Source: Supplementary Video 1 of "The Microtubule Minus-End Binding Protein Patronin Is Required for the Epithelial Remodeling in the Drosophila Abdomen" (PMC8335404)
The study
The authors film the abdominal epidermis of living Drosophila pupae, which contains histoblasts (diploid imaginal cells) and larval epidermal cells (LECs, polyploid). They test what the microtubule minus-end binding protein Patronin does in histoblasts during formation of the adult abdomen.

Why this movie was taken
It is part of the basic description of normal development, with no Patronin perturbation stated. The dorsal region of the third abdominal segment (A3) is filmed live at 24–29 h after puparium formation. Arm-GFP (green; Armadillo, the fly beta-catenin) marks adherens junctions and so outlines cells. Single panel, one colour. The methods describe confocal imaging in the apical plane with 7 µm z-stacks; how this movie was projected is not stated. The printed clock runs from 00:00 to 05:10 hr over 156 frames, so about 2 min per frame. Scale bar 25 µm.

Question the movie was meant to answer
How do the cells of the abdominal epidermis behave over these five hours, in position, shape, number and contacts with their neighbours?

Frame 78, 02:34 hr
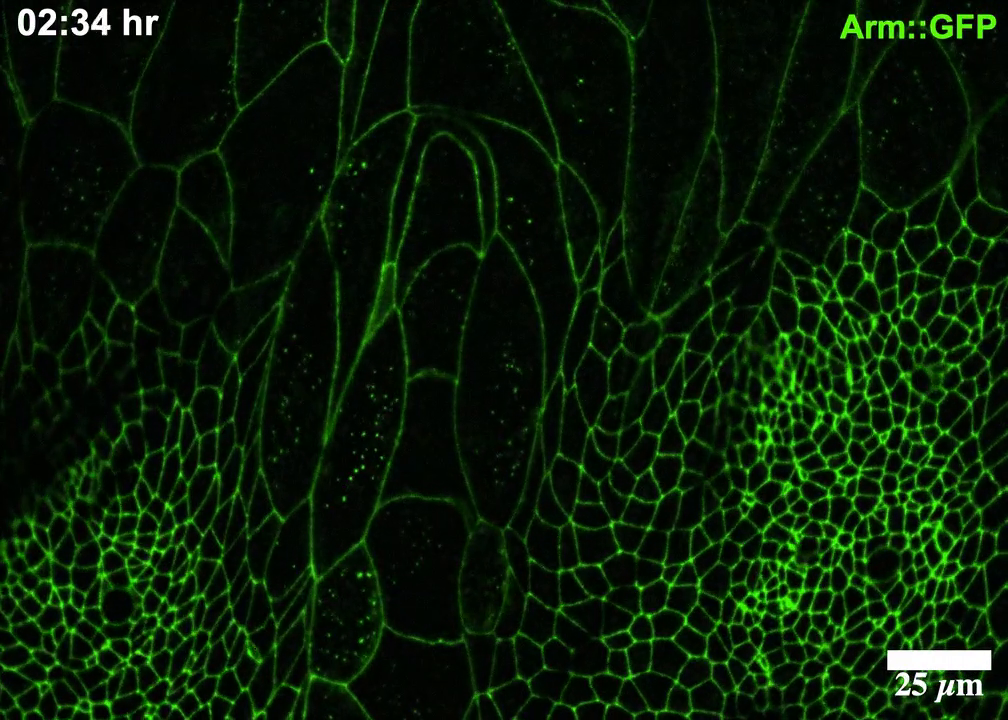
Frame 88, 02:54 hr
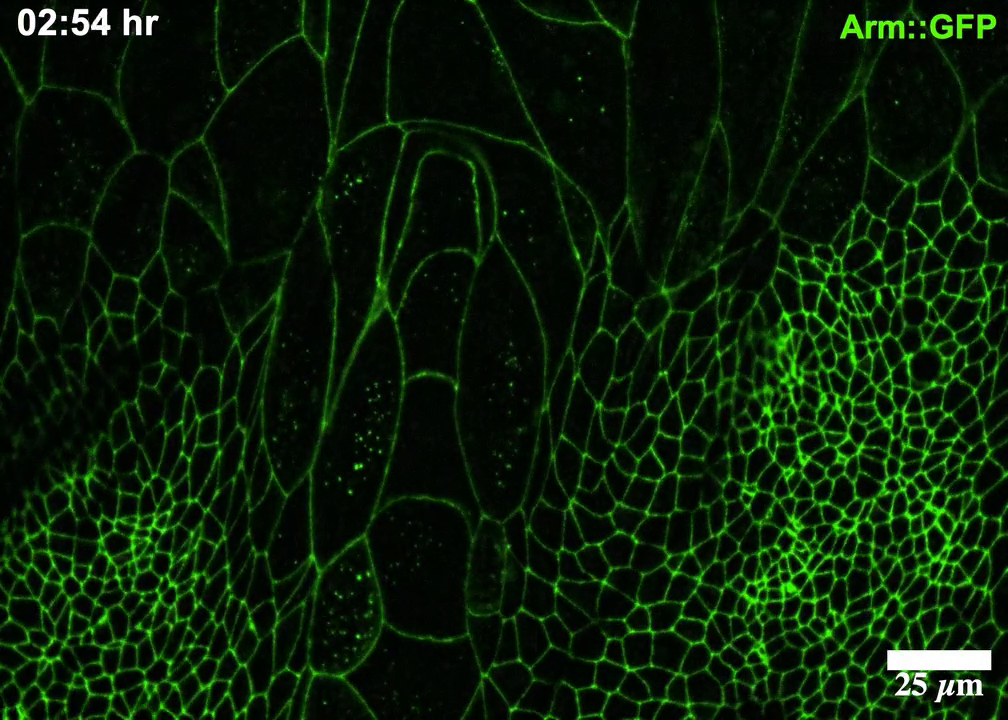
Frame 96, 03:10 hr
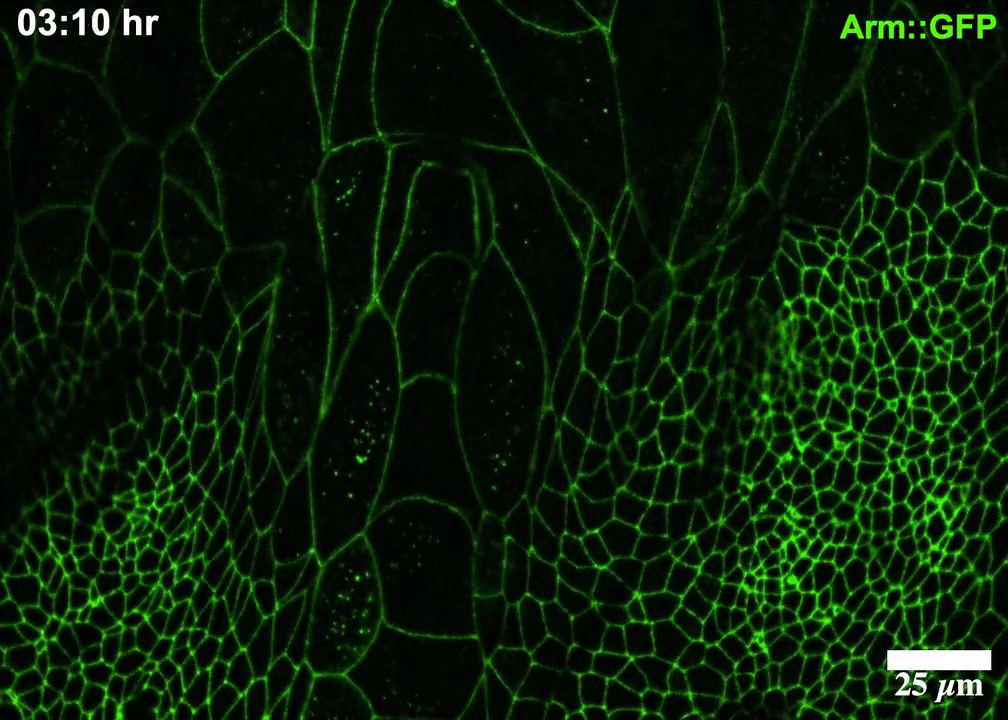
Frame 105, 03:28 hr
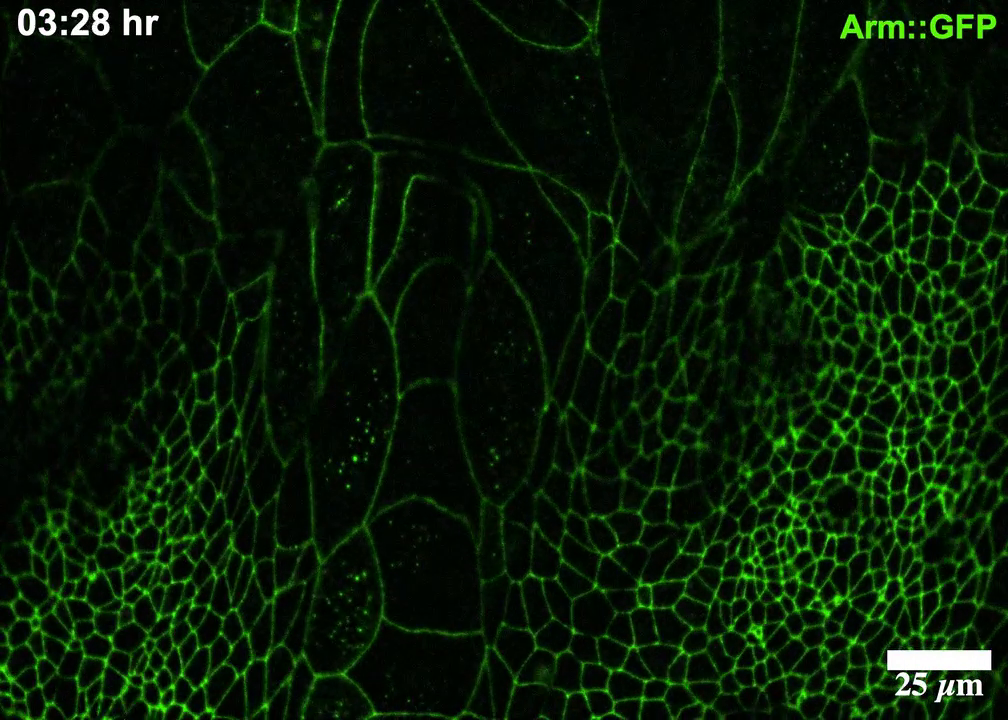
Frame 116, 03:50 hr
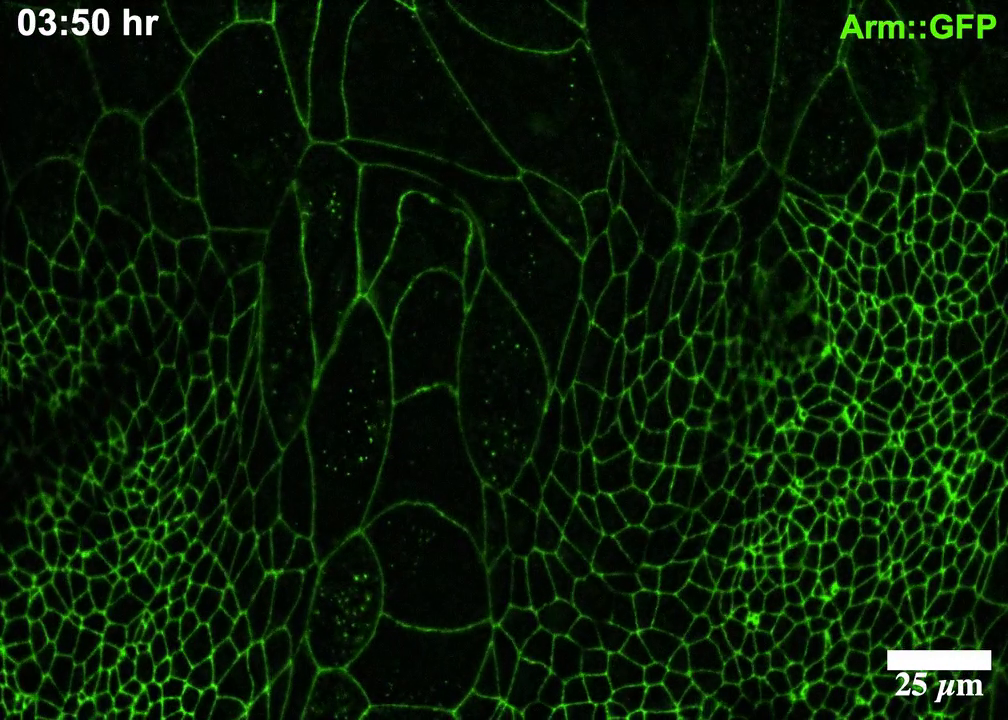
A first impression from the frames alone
Spaced, persistent, Arm-rich tiny apices that never close. Seen: a handful of histoblasts have apices of about 2 µm with dense Arm-GFP, some ring-shaped, with neighbours arranged like spokes around them. Traced back on the sheets, several are already present by about 03:06, and one tiny apex perhaps by 02:20, earlier than the 03:30 given in my summary. They travel with the tissue, are spaced roughly 10–25 µm apart, lie in a band on one side of the core, and last for two hours or more. LECs of similar final size close within tens of minutes, so extrusion is a poor fit. Inference: spacing by lateral inhibition suggests sensory-organ precursors or their daughters. Alternatives are constricting or mechanically pinned histoblasts. Junction condensation could be an early sign of bristle fate, but identity is unmarked.

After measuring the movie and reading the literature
Tiny bright cell tops, perhaps bristle precursors
In the forming fly abdomen six tracked skin cells keep very small, bright tops to the end of the film, and one of them opens for about half an hour as dividing cells do and then narrows again, which would fit bristle-making precursor cells but is not proved because nothing in the film marks cell identity.

No test in this movie can name these cells: there is no fate, nuclear or caspase marker, and only one pupa. The spacing test, the one pattern test available, did not support lateral inhibition: distances of 15-22 um between detected sites are no larger than chance, and the one-sided band is not significant.

What is seen is still real. Of eight sites chosen late and tracked through the larger nest, six are clear tiny bright apices. From frame 98 to 156 their peak Arm-GFP relative to nearby junctions rises from 1.3-1.7 to 2.2-3.5. Of 90 random junction points tracked in the same way, one reaches that range; of the 12 controls that began equally bright, none does. Late choice of bright sites favours a rise. Total signal in a small disc exceeds the 95th percentile of controls at four of six sites, but not at D or G, so true enrichment of Arm, as opposed to crowded membrane, is untested.

None of the six vanishes during the film. One, B, does something the first reader missed: a bright point until frame 102, it opens to a cell-wide dark lumen at 116, is crossed by bright membrane at 120-122 and narrows to a ring. No control point does this (0 of 90). D starts to open as the film ends, G opens only partly, and C, E and F show no clear opening.

Ordinary histoblasts in the same tissue round up for about 20-30 minutes and divide (10 candidate events shown), so B's opening has the timing of a mitosis. Small crowded cells also open when they divide, so this argues for division and against extrusion in B, but not for sensory identity. By eye, the ordinary divisions shown do not leave a new persistent ring.

The sensory reading rests on the literature. Notum precursors have small concave apices before they round up for mitosis, although their Arm level was reported unchanged. In abdominal segment A3, precursor-lineage cells were first seen at 27 h, with a filmed division at 27 h and pairs by 29 h; B opens at about 27.5-28 h. I put bristle precursors at about 65%, with mechanically crowded ordinary cells as the main rival.

The source paper does not mention these cells in its searched text or the eight figures viewed, and its other opened movies lack junctions. At best this is an abdominal example of a known precursor shape. Arm-GFP filmed with neuralized-H2B-RFP would decide.

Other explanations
(a) Ordinary histoblasts pinned or crowded, about 22%. For: early bright patches lie in the dense core; spacing is not beyond chance; bright patches also sit beside some ordinary mitoses. Against: 0 of 12 initially bright control points rose to the sites' level, and contrast grows as the tissue thins. (b) Slow or stalled extrusion, about 8%. For: small apex with spoke-like neighbours. Against: 0 of 6 vanish in 1.6 h or more; B widens. LEC closure time was not measured by me, and no caspase signal exists. (c) Leftover bright post-division interfaces, about 4%. Against: B is bright for over an hour before it opens; displayed ordinary divisions do not leave one by eye. (d) Focus or folding artefact, about 1%. A blurred fold exists near x 740-800, y 340-400, but the sites are sharp and move with the mesh. A solid blob near x 735, y 690 at the end is a separate object and was excluded.

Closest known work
Nearest: PMC5769646 (passages opened): notum SOPs have reduced, concave apices before mitosis and round up in mitosis; differs in tissue and reports Arm and E-cad unchanged. PMC2409322 (passages opened): same tissue, segment and age; SOPs arise in migrating A-compartment histoblasts, first division filmed at 27 h APF, AP pairs by 29 h; uses elav>cd8GFP, and the passages read do not treat apical area or junctions. PMC8516416 (passages opened): E-cad at the notum pIIa-pIIb interface assembles as in epidermal daughters. PMC3314956, PMC9233712 (search results only): LEC constriction and apoptosis; caspase-dependent extrusion. Left as new if the identity holds: the small apex in abdominal histoblasts, its local Arm brightness, and re-narrowing after one opening.

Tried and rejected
Spacing larger than chance: rejected. One-sided band: not significant. Evenness of spacing: suggestive only. Automatic detection printed no result at frames 30, 60, 96, 116, 136 or 152 because three or fewer sites passed. First two mitosis controls caught no division; a third did (37 candidates after merging, 10 displayed, the rest not checked). Integrated-signal test failed to separate 2 of 6 sites (D, G) from controls. Global dimming and saturation as cause: rejected. Daughters and division axis of B: not assignable.

